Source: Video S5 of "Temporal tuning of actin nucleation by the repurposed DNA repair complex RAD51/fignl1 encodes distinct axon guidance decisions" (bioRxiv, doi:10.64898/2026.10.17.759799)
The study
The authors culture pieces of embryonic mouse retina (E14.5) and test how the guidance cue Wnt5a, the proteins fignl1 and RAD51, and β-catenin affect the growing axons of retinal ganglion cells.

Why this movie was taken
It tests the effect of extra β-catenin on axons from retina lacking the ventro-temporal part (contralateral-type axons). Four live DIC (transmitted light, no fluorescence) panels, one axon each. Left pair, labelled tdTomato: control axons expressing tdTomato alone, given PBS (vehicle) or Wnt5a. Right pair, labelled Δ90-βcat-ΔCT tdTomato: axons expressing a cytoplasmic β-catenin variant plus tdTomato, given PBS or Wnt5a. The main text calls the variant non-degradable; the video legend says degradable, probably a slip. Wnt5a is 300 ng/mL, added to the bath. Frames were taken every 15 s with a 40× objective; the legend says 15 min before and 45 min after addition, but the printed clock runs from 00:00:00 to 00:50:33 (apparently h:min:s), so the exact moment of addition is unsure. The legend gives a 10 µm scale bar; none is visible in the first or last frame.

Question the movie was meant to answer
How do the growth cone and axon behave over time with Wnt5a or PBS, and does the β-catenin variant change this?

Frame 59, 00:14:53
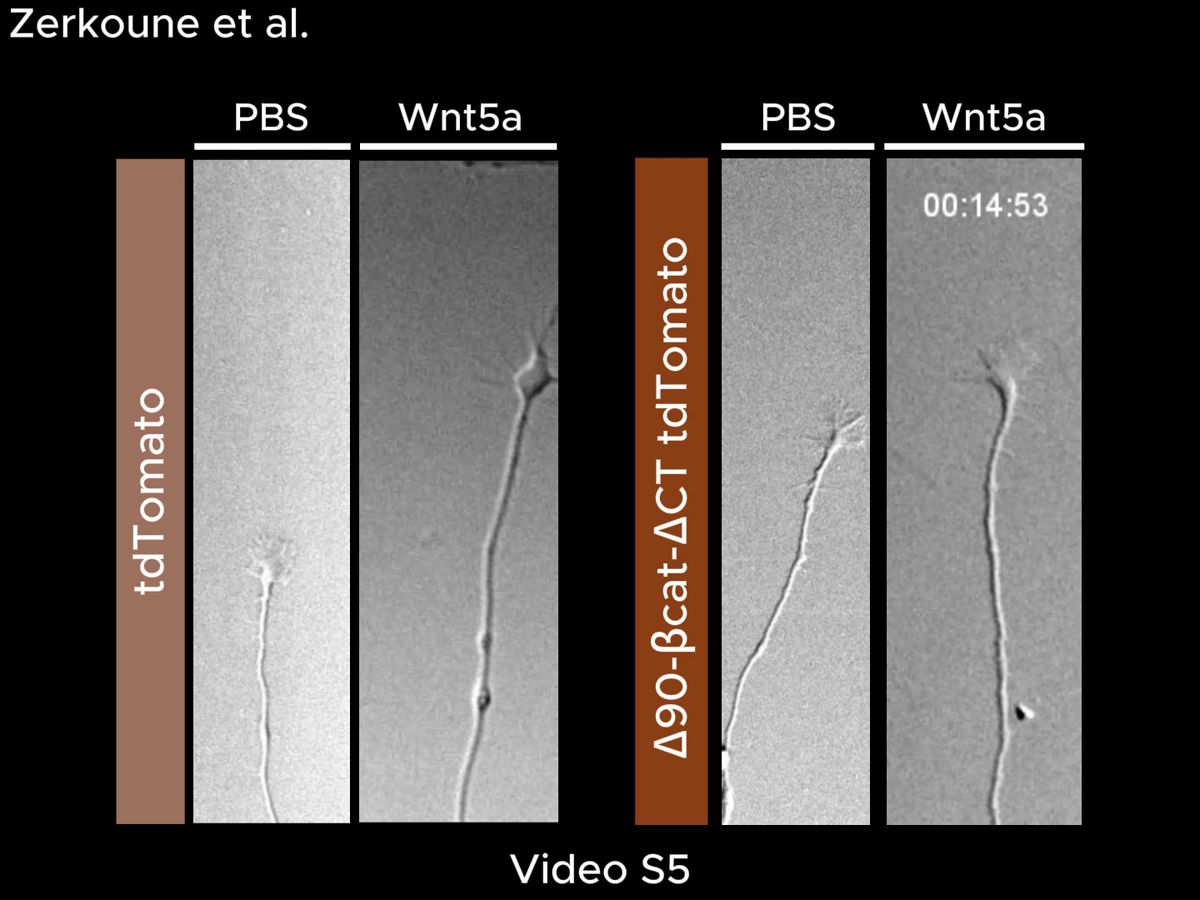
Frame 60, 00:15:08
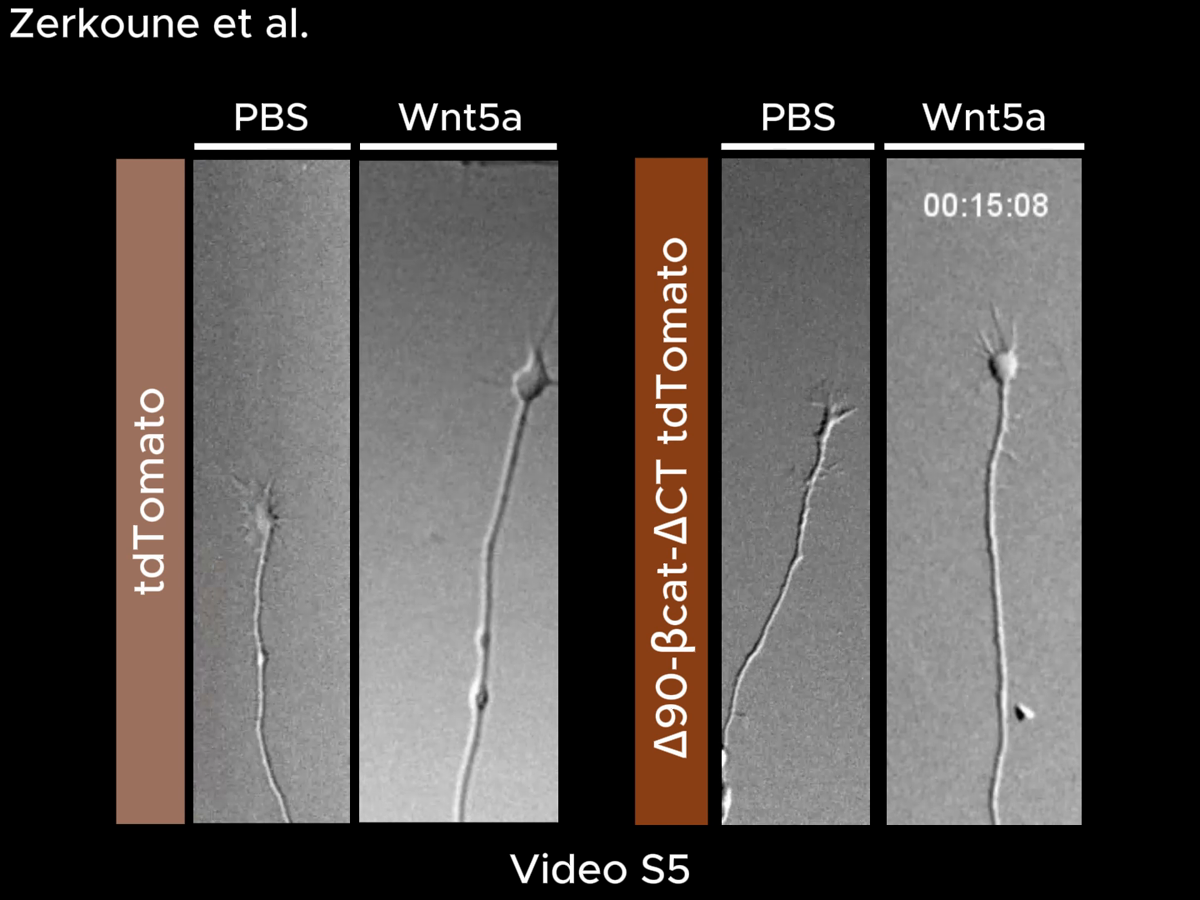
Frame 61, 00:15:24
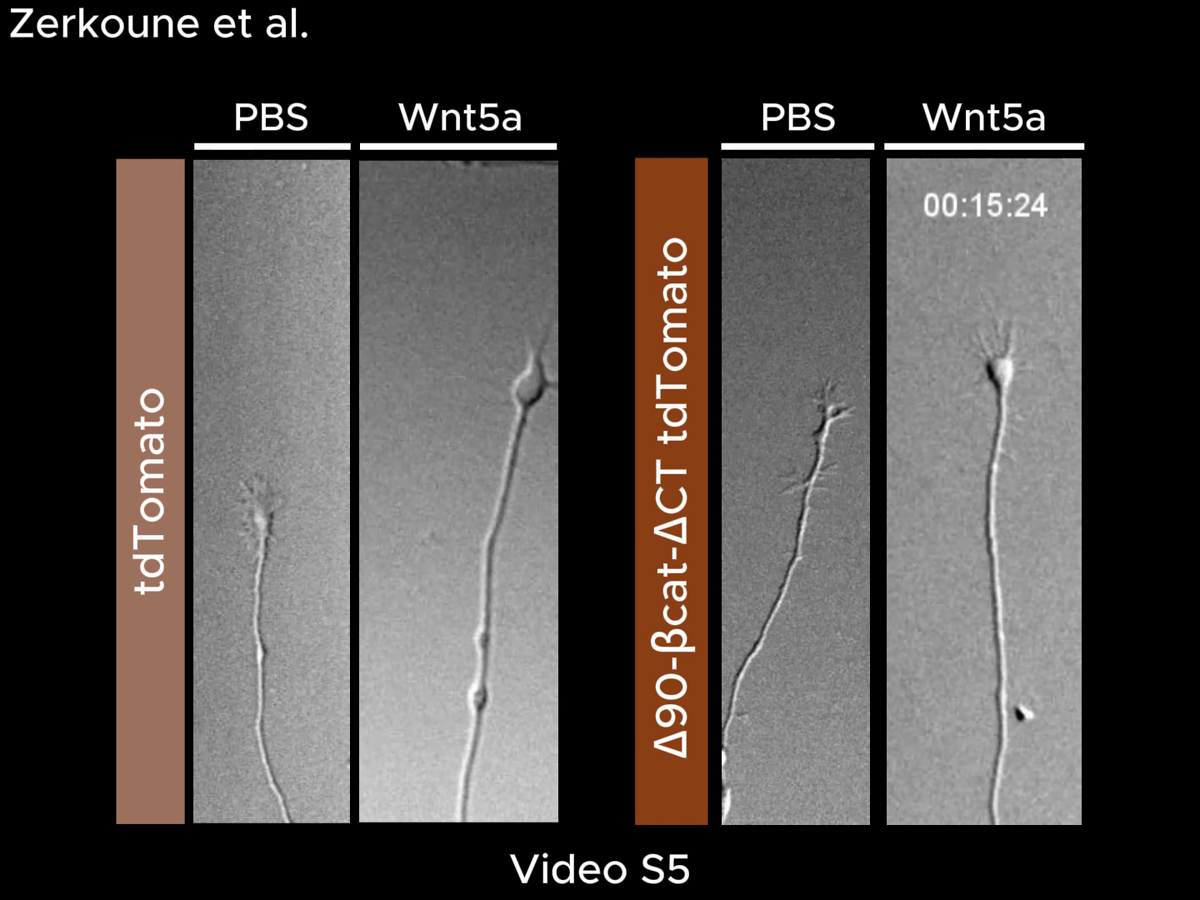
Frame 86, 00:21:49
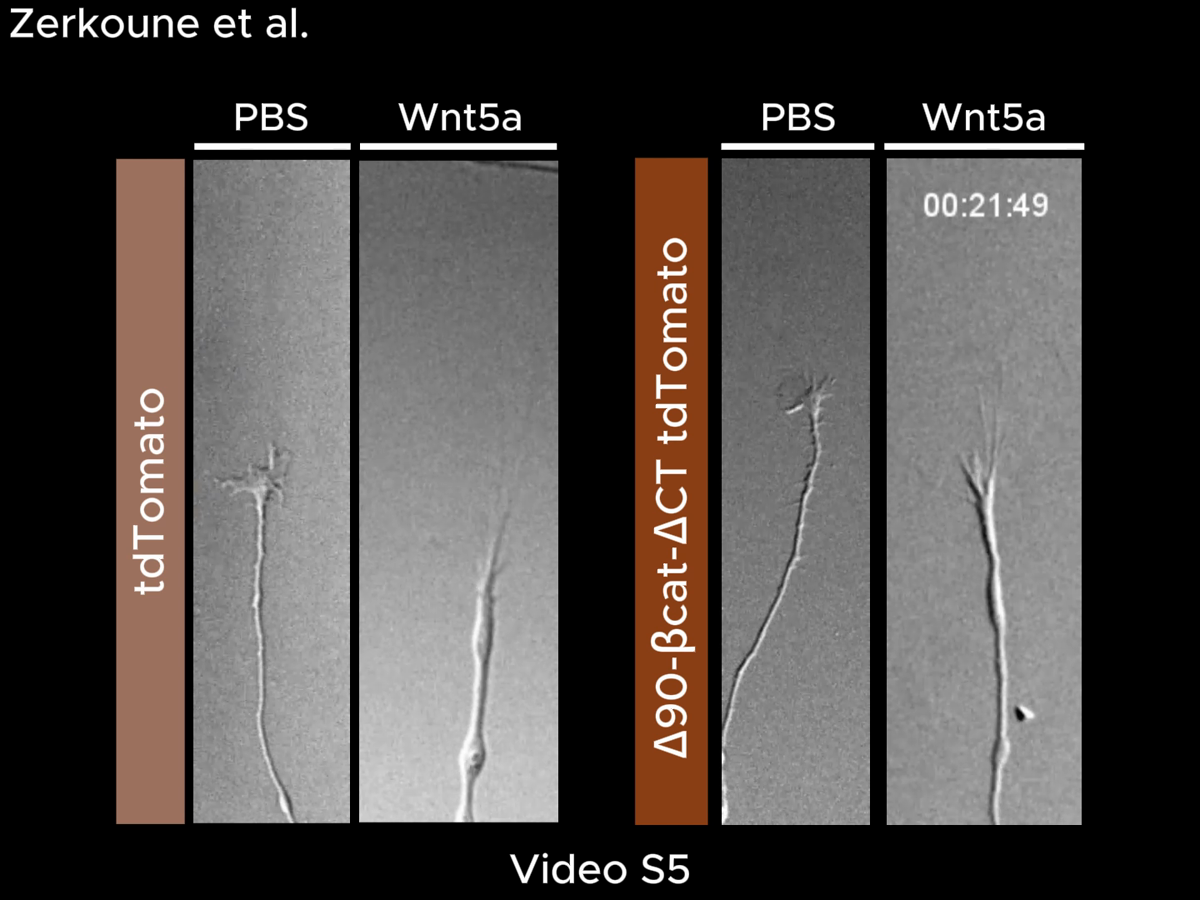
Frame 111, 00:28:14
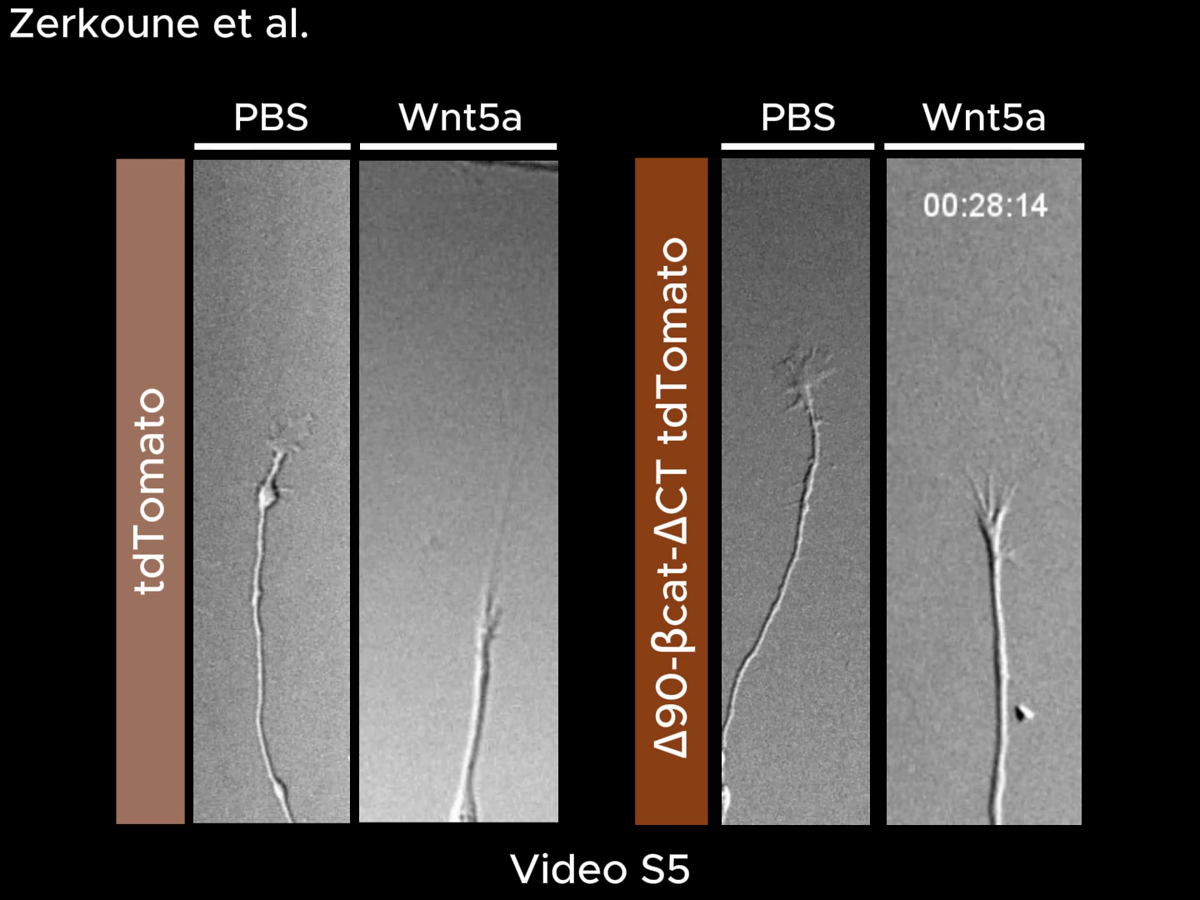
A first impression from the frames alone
The collapsed cone's bulb moves behind the tip and fades as the rear swelling enlarges. Seen: the rounded cone becomes a spindle lying behind a tapered tip (frames 74 to 86), then flattens out. By frames 91 to 96 the rear shaft swelling looks clearly larger and granular. Inference: membrane, organelles and cytoplasm from the dismantled cone may travel back and collect at the swelling, so retraction would include bulk retrograde salvage as well as shortening. Retrograde flow of endocytosed membrane during collapse is established in other neurons. Local accordion-like thickening of a shortening shaft, or a focus change, could also enlarge the swelling.

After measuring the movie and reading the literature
Swelling grows as a repelled axon shortens
In one retinal axon retracting from a repellent, the rounded-up tip slid back and flattened out, while a swelling further back began to grow before the tip had lost material, probably by gathering up the shortening shaft; of three other repelled axons, only one showed any enlargement, and it was brief.

What cannot be decided comes first: DIC has no label, so the source of the growing swelling is untested. Sustained growth was found in 1 of 4 Wnt5a axons.

In that axon the first reader's observation holds. After Wnt5a the growth cone rounds into a bulb that slides back behind the tip, keeps about 18 px width to frame 80, and flattens to 11 px by frames 91-95. A swelling further back widens from 11 to 18 px; a second width measure agrees (21 to 28 px). The shaft stays at 6-8 px and drift is small.

The order of events does not favour salvage as the trigger. Growth starts at about frame 70 and is roughly half complete by frames 76-80, while the bulb is still full size. Just ahead of the swelling a bead bends into an elbow and merges with it. In the neighbouring beta-catenin axon, kinks and side loops form far behind an intact bulb within about a minute of the first retraction, and one becomes a travelling swelling. I infer that shaft shortening and folding starts the swelling. The volume budget is loose: lost shaft equals 0.6 to 2.2 times the gain, depending on the frames chosen.

Several results go against a simple shaft account. Later growth overlaps loss of the bulb, the shaft between thickens, and a weak bulge comes within 50-70 px of the swelling. In the S3 control the swelling enlarges briefly (15 to 22 px) after the thick front region reaches it. The beta-catenin swelling shows no lasting gain and the S3 null swelling little or none, although both axons shorten. The beta-catenin case also counts against salvage, because its swelling did not widen as its bulb vanished. Backward movement of shaft swellings is the robust part: 4 of 4 Wnt5a axons, and none seen in 4 PBS axons.

Related events are known. In cannabinoid-treated axons microtubules loop and then consolidate into a bulb under actomyosin contraction; in NG108-15 cells a condensed bulb moves back with the neurite; membrane retrieval is documented within growth cones. What is left as new is the timing of a second, growing shaft swelling in one axon.

The source paper shows stills of what appears to be this axon (Fig. 7K) and measures collapse, retraction and regrowth, but neither names nor plots the swelling. Dye or a mitochondrial label placed in the cone before Wnt5a, in many axons, would settle its source.

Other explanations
1. Bulk transfer from cone to swelling (first reader): about 30% as a substantial contributor. For: bulb loss and rear gain overlap from frame 81; the shaft between thickens 6.2 to about 7.5 px; a weak bulge reaches 50-70 px ahead of the swelling (7.4, 8.2, 7.7 px at frames 90, 93, 96); the S3 control swelling enlarges just after the front region meets it. Against: early growth precedes bulb loss; no clear wave crosses the last 30-50 px (6.9-7.5 px in frames 81-107); in the beta-catenin axon the shaft swelling did not widen as its bulb was lost (21.0 px at frame 82, 17.6 at 90).
2. Focus or display change: about 5%. For: brightness jumps and clipping. Against: two width measures agree and shaft width changes little; the debris spot stays recognisable.
3. Organelle jam or local osmotic/calcium beading: about 10%. For: granular contents; explains why only some axons enlarge. Against: growth accompanies visible buckling. Not separately testable in DIC.
4. Ordinary varicosity behaviour unrelated to Wnt5a. For: the bead exists before treatment. Against: backward travel in 4 of 4 Wnt5a and none seen in 4 PBS axons.

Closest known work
PMC4179426 (opened in passages), nearest. Cannabinoid-treated hippocampal axons. Same: fast retraction with a bulb and thin trailing remnant; microtubules bend into periodic local loops before consolidating into a bulb; actomyosin contraction. Left as new: a second swelling on the shaft that grows while the tip bulb flattens, timed in one axon, with another cue and neuron.
PMC3705140 (opened in passages). NG108-15 cells. Same: microtubules condense into a bulb at the tip, buckle and loop, and the dense mass moves back as the neurite withdraws; retraction fibres. Differs: cell line; no bulb flattening beside a growing shaft swelling in the passages read.
PMC3337222 (opened in passages). Membrane retrieval in growth cones; peripheral tubules move toward the central domain at about 10 um/min and fuse or recycle within 1-2 min. Supports retrieval inside the cone, not transfer to a shaft swelling.
PMC9406316 (search opening only). Mechanical interactions shape axon swellings; different setting.

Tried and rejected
Withdrawn from the first version: that the S3 null swelling clearly enlarges (a check does not support it), and that its growth argues against a need for a bulb. Panel boundaries were wrong in checks and for one picture; redone in a check. Path tracing failed at frames 65 and 69 (excluded), was wrong at 64, 68 and 72, and unreliable for the bulb before about frame 66. Bulb readings after frame 97 pick up the reforming tip. Summed contrast missed the known enlargement and was replaced by edge-to-edge width, which recovers it. In a check the S3 control front-region track slipped off the axon and is not used; the meeting of front and swelling rests on the a check kymograph. In a check the S3 PBS boxes include fixed debris lines. One print failed in a check. No conversion to micrometres.

